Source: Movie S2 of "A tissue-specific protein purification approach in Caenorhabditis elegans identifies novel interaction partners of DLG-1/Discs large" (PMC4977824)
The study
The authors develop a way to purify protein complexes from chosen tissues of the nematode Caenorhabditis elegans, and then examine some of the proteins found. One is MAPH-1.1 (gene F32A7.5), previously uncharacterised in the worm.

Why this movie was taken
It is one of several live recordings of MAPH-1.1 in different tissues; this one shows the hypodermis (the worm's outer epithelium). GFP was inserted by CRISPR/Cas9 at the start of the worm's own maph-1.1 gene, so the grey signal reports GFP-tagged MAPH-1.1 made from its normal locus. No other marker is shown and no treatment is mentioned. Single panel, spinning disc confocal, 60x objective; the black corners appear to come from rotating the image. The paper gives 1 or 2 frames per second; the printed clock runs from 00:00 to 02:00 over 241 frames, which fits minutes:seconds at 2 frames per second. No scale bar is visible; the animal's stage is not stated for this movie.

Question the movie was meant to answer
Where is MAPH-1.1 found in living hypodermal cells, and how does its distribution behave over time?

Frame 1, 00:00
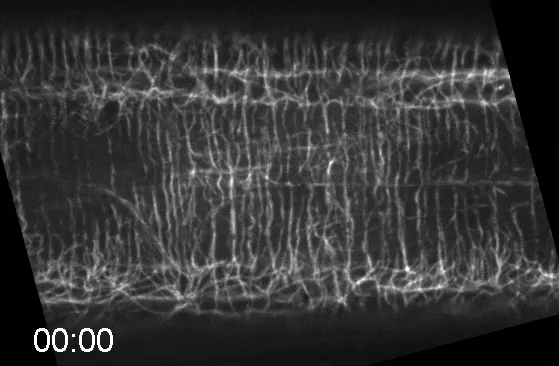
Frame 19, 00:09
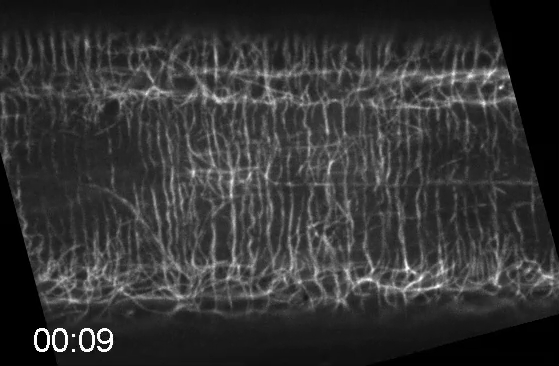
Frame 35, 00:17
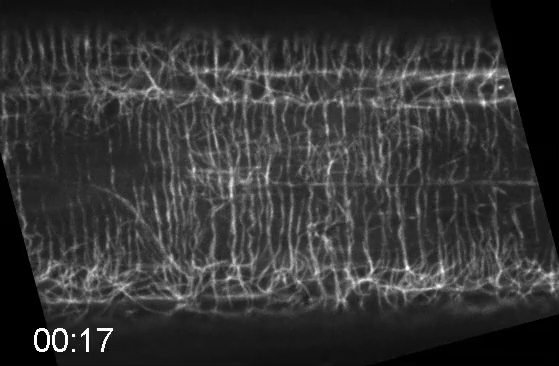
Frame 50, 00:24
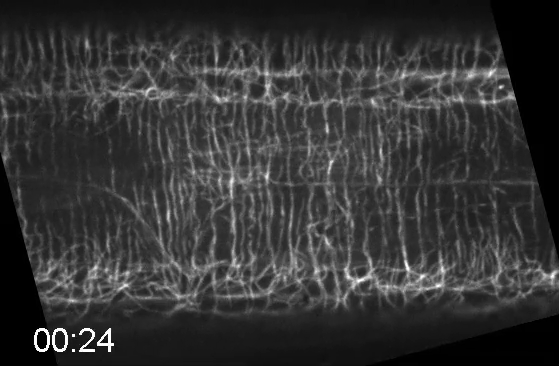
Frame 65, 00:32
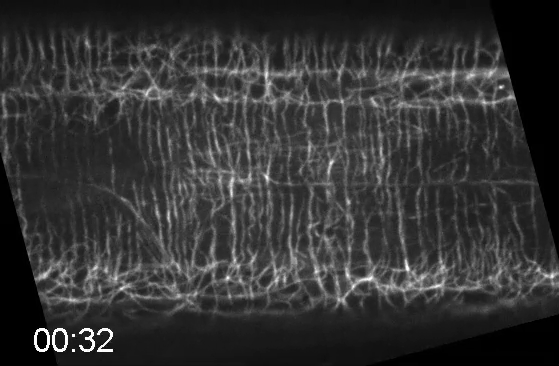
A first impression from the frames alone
The fine longitudinal line coincides with a break in the circumferential array. Seen: beside the line, especially away from the oblique bundle, many circumferential strands on one side begin at or very near it, while the other side is sparse or has strands out of register. Few strands clearly cross it there. The notes treat the line only as a possible neurite or bundle, not as a boundary. Known: body-wall muscle quadrants contain rows of muscle cells, and sublateral neurites run near the middle of quadrants. Inference: the line could mark a muscle-cell border, an embedded neurite, or a seam where two sets of hypodermal microtubules meet, so the array may consist of two half-arrays.

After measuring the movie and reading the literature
Skin microtubules partly break along a lengthwise line
In one patch of worm skin, about 15 micrometres long, only about half of the hoop-like microtubule bundles could be followed across a thin lengthwise fibre, but along the rest of the same fibre, and at the best-seen similar fibre in another movie, most pass straight across.

What cannot be tested comes first: the movie is one focal plane with one marker, so neither the identity of the line nor why bundles stop beside it can be decided. Growth arrest could not be counted.

The skin over each muscle band of C. elegans carries hoop-like microtubule bundles. Here a fine lengthwise fibre runs through that array. The first reader proposed that the hoops break at it and that the array may be two half-arrays.

The fibre is real and stays within 1-2 pixels for two minutes. The break is real in one stretch only. In the right third, about 15 micrometres if the published scale applies, 5 of 11 tracings succeed across the fibre, against 13 of 16 below and 9 of 13 above. The drop is present in all seven time windows, and only 2 of 936 overlapping windows elsewhere in the array are as low. A second tracing method agrees. 

Several results go against a sharp boundary. Strand positions match across the fibre for five of eight strands, no worse than in rows above it. Lost register extends about 16 pixels above. Some strands, near x = 419, 427 and 533, look continuous. Numbers of strands on the two sides are similar. Along the same fibre, 13 of 20 tracings cross in the middle, as in rows above, and 18 of 20 on the left. A division into two half-arrays is therefore contradicted.

In Movie S6 one well-placed similar line is crossed in 20 of 21 tracings and another in 6 of 8. Two more show fewer crossings, 10 of 17 and 8 of 14, but lie at the fading rim or image edge and cannot be judged.

A neurite at the muscle-skin interface is the likeliest identity: fixed position, reported neuronal expression, and oblique bundles that reach or join such lines in both movies. This is inferred. Strands bending into the fibre suggest that part may be hypodermal microtubules. Focus, masking by the brighter fibre and chance remain possible.

The source paper does not mention the line or a break in the text passages, Fig. 7 or Fig. S6. The nearest paper opened, PMC7755398, describes the same array with the same tag. Only the partial break beside a line is left as new, and absence from passages and searches is weak evidence. A z-stack with neuronal and muscle-membrane markers, and EBP-2 tracking at the fibre in several animals, would settle it.

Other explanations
These overlap and do not sum to 100%.
1. Chance coincidence in a patchy array: about 20%. For: one patch, about 11 tracings, middle and left not broken. Against: only 2 of 936 off-line windows are as low (overlapping windows).
2. Focus or optical masking: about 25% as a contributor. The array may pass above or below the plane, or the brighter line on the right may hide faint strands. For: single plane, weaker signal on the right. Against: similar strand widths on the two sides; the same tracing crosses a line in S6 in 20 of 21. Cannot be excluded without a z-stack.
3. Muscle-cell border: about 10%. For: expected somewhere in a quadrant (established knowledge). Against: no clear background step (37 against 36; 34 against 33); no muscle marker.
4. Longitudinal hypodermal microtubule bundle fed by bending strands: about 20%. For: bends and contrast change. Against: stable position.
5. A seam dividing the array into two half-arrays: about 3%. Against: 18 of 20 and 13 of 20 traceable across the other two thirds.

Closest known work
Nearest: PMC7755398 (opened in passages). Same GFP::MAPH-1.1 tag; ordered circumferential bundles in dorsal and ventral hyp7 under the muscle quadrants, meshwork laterally. What is left as new is only a partial local break beside a lengthwise line, which the passages read do not mention.
PMC4608005 (opened in passages): regular circumferential bundles in hyp7; fewer without NOCA-1 and PTRN-1. No lengthwise break in those passages.
PMC7043892 (opened in passages): ordered over muscle, haphazard laterally.
PMC6514414 (opened in passages): embryonic epidermal microtubules nucleate from hemidesmosomes and seam junctions; different stage and structure.
PMC6451362 (review, opened in passages): lengthwise sublateral SAX-7 stripes in hypodermis; no microtubule break.
PMC6952388 (opened in passages): touch axons ensheathed by epidermis and attached by hemidesmosomes; no array break in those passages.
PMC12314657 (not opened; title and opening only): UNC-52 absent around nerve-cord tracts.

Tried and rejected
Row correlation alone: also low off the line and sensitive to tilt and periodicity. Peak matching: no excess mismatch at the line, which counts against the finding. One-sided sparseness: weak. Background step for a muscle border: none clear. Kymographs for tip arrest: too noisy. Drift and bleaching: small. My first statement that S6 strands cross three of four lines was too strong: tracing counts are clear for one, good for a second with few strands, and reduced at two rim lines.

